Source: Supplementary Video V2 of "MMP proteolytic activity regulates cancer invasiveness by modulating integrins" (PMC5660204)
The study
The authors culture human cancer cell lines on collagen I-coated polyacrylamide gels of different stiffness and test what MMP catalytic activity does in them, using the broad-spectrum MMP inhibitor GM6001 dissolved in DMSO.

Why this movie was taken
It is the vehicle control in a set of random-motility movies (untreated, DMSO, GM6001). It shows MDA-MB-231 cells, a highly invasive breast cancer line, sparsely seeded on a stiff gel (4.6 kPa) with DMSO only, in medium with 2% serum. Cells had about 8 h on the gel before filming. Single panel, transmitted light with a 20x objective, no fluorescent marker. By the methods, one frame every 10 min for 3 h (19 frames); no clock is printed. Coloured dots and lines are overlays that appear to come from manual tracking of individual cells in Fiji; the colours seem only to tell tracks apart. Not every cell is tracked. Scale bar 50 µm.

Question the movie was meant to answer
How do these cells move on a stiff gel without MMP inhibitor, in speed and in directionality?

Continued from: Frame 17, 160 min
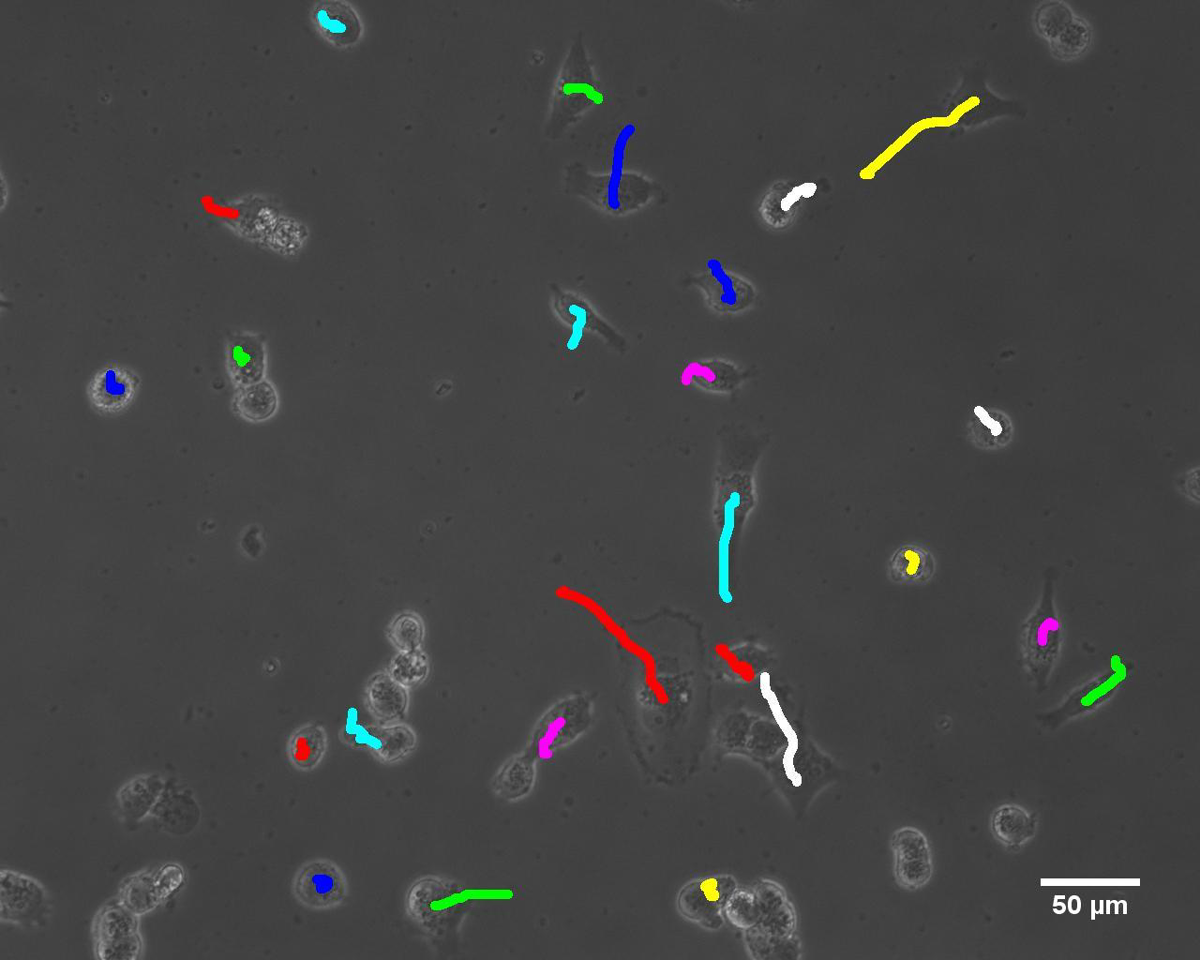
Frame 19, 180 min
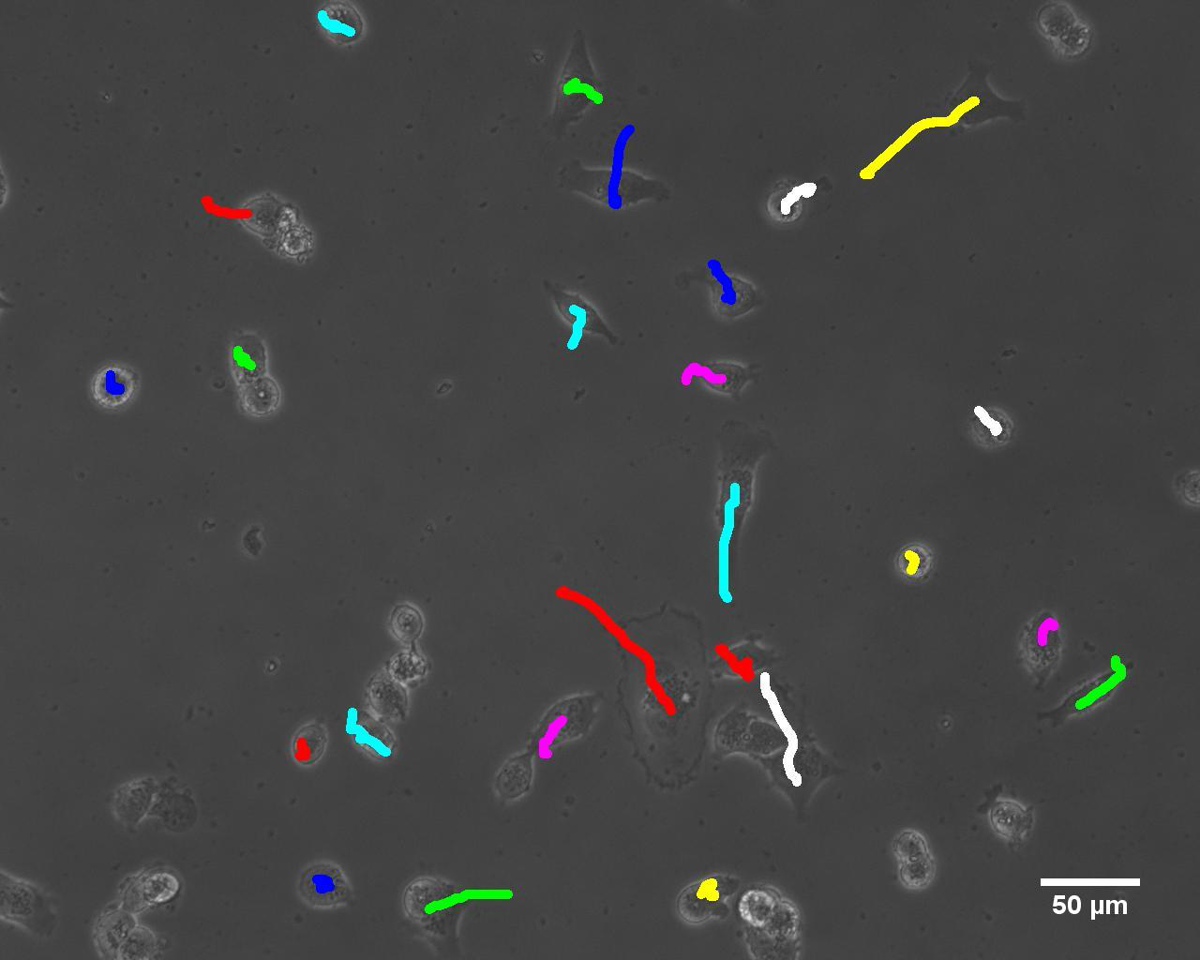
The main movers end the film nearly at rest, while cell shape keeps changing. The broad cell's lamella ring and granule barely shift, although its track lengthens by about 7 µm, so the track overstates travel here. The upper cluster cell's body gains only about 2 µm behind a broad front, and the upper-right cell stalls. The lower cell of the former topmost pair stays stretched sideways, its opposed ends probably balancing each other's traction.

At far right, a spindle cell keeps its long upper process to 170 min, then withdraws about 17 µm of it by 180 min and becomes oval, consistent with sudden adhesion release under myosin tension. The isolated round cell nearby turns bright and lobed at 170 min and ends more compact than it began, so it is contracting, perhaps dying, rather than spreading. In the left-hand pair, the intact cell has crept about 22 µm over the film to lie against its blebbed neighbour; whether it is engulfing it cannot be told. The waisted pair remains joined by a thin neck.

Over 3 h, the longest tracks run fairly straight or gently curved for about 55-80 µm net (0.3-0.45 µm/min), while about 10 of 25 tracked cells end within 15 µm of their start. Uninhibited motility is thus intermittent and heterogeneous; only comparison with GM6001 can show what MMP activity contributes.

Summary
MDA-MB-231 cells crawl individually. From other work, actin polymerisation extends a lamella, integrins grip the collagen coat, and myosin II draws the body forward and detaches the rear. At 0 min, about 8 h after seeding, most cells are still rounded and a minority are spread or polarised. The upper-right cell advances about 30 µm and breaks contact with its neighbour by 40 min. The upper cluster cell frees its tail at 50-60 min while the lowest cluster cell crawls the opposite way. The broad central cell builds a wide leading lamella by 100 min and withdraws its tail by 130 min. Neither rear release brings a measurable burst of speed, and these movers slow after about 100 min. The broad cell, probably binucleate, becomes ringed by lamella by 160 min and nearly stops. Two central spindles that touched by 120 min part at 140-150 min, and only the lower one retracts. Most rounded cells stay nearly in place, but several spread, one at far right becomes a travelling spindle, one near the lower edge creeps about 40 µm, and at least two probably die. The cycle of protrusion, traction and release therefore runs intermittently, in a subset of cells.

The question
The movie answers partly. Without inhibitor, speed is highly heterogeneous. Four of 25 tracked cells cover roughly 55-80 µm net in 3 h (0.3-0.45 µm/min), with peaks near 1 µm/min. The median is about 17 µm, and about 10 cells end under 15 µm. The fast cells follow fairly straight or gently curved paths, but different cells head in different directions, so no common bias is evident. The 40, 100 and 180 min frames show this best. Precision is limited because some track points lag or overshoot their cells, 10 min steps hide short turns, and the sample is small. In the companion GM6001 movie, 19 readable tracks reach a median of about 11 µm and none exceeds 40 µm, which hints at slower movement, but one field each cannot establish it. Cells in the untreated movie are mostly well spread already, so spreading state also differs between fields. Stiffness needs its own comparison.

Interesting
First, several movers head away from a touching neighbour: the upper-right cell by 40 min, both outer cells of the cluster by 70 min, and the topmost pair, whose bridge parts at 100-110 min. This could be contact inhibition of locomotion, which in prostate cancer cells depends on EphA receptors (PMC4058079). I am moderately sure of the pattern but not of the cause; headings after contact could be compared with isolated cells, with and without Eph receptor blockade.

Second, the broad cell keeps its lamella but loses its single front and stalls beside a cluster at 130-160 min. Protrusion may have lost its directional bias, perhaps because of the neighbours. The shape change is clear and the cause speculative; a Rac biosensor with traction force microscopy would test it.

Third, when the central spindles part at 140-150 min, the lower one withdraws a process of about 20 µm and its body then shifts a few µm away, while the upper process barely moves. This suggests rear release in one cell rather than a shared tense link, although unequal adhesion could hide recoil on the upper side. I am confident of the asymmetry but not of the cause; laser cutting with or without blebbistatin, imaged every few seconds, would distinguish these.

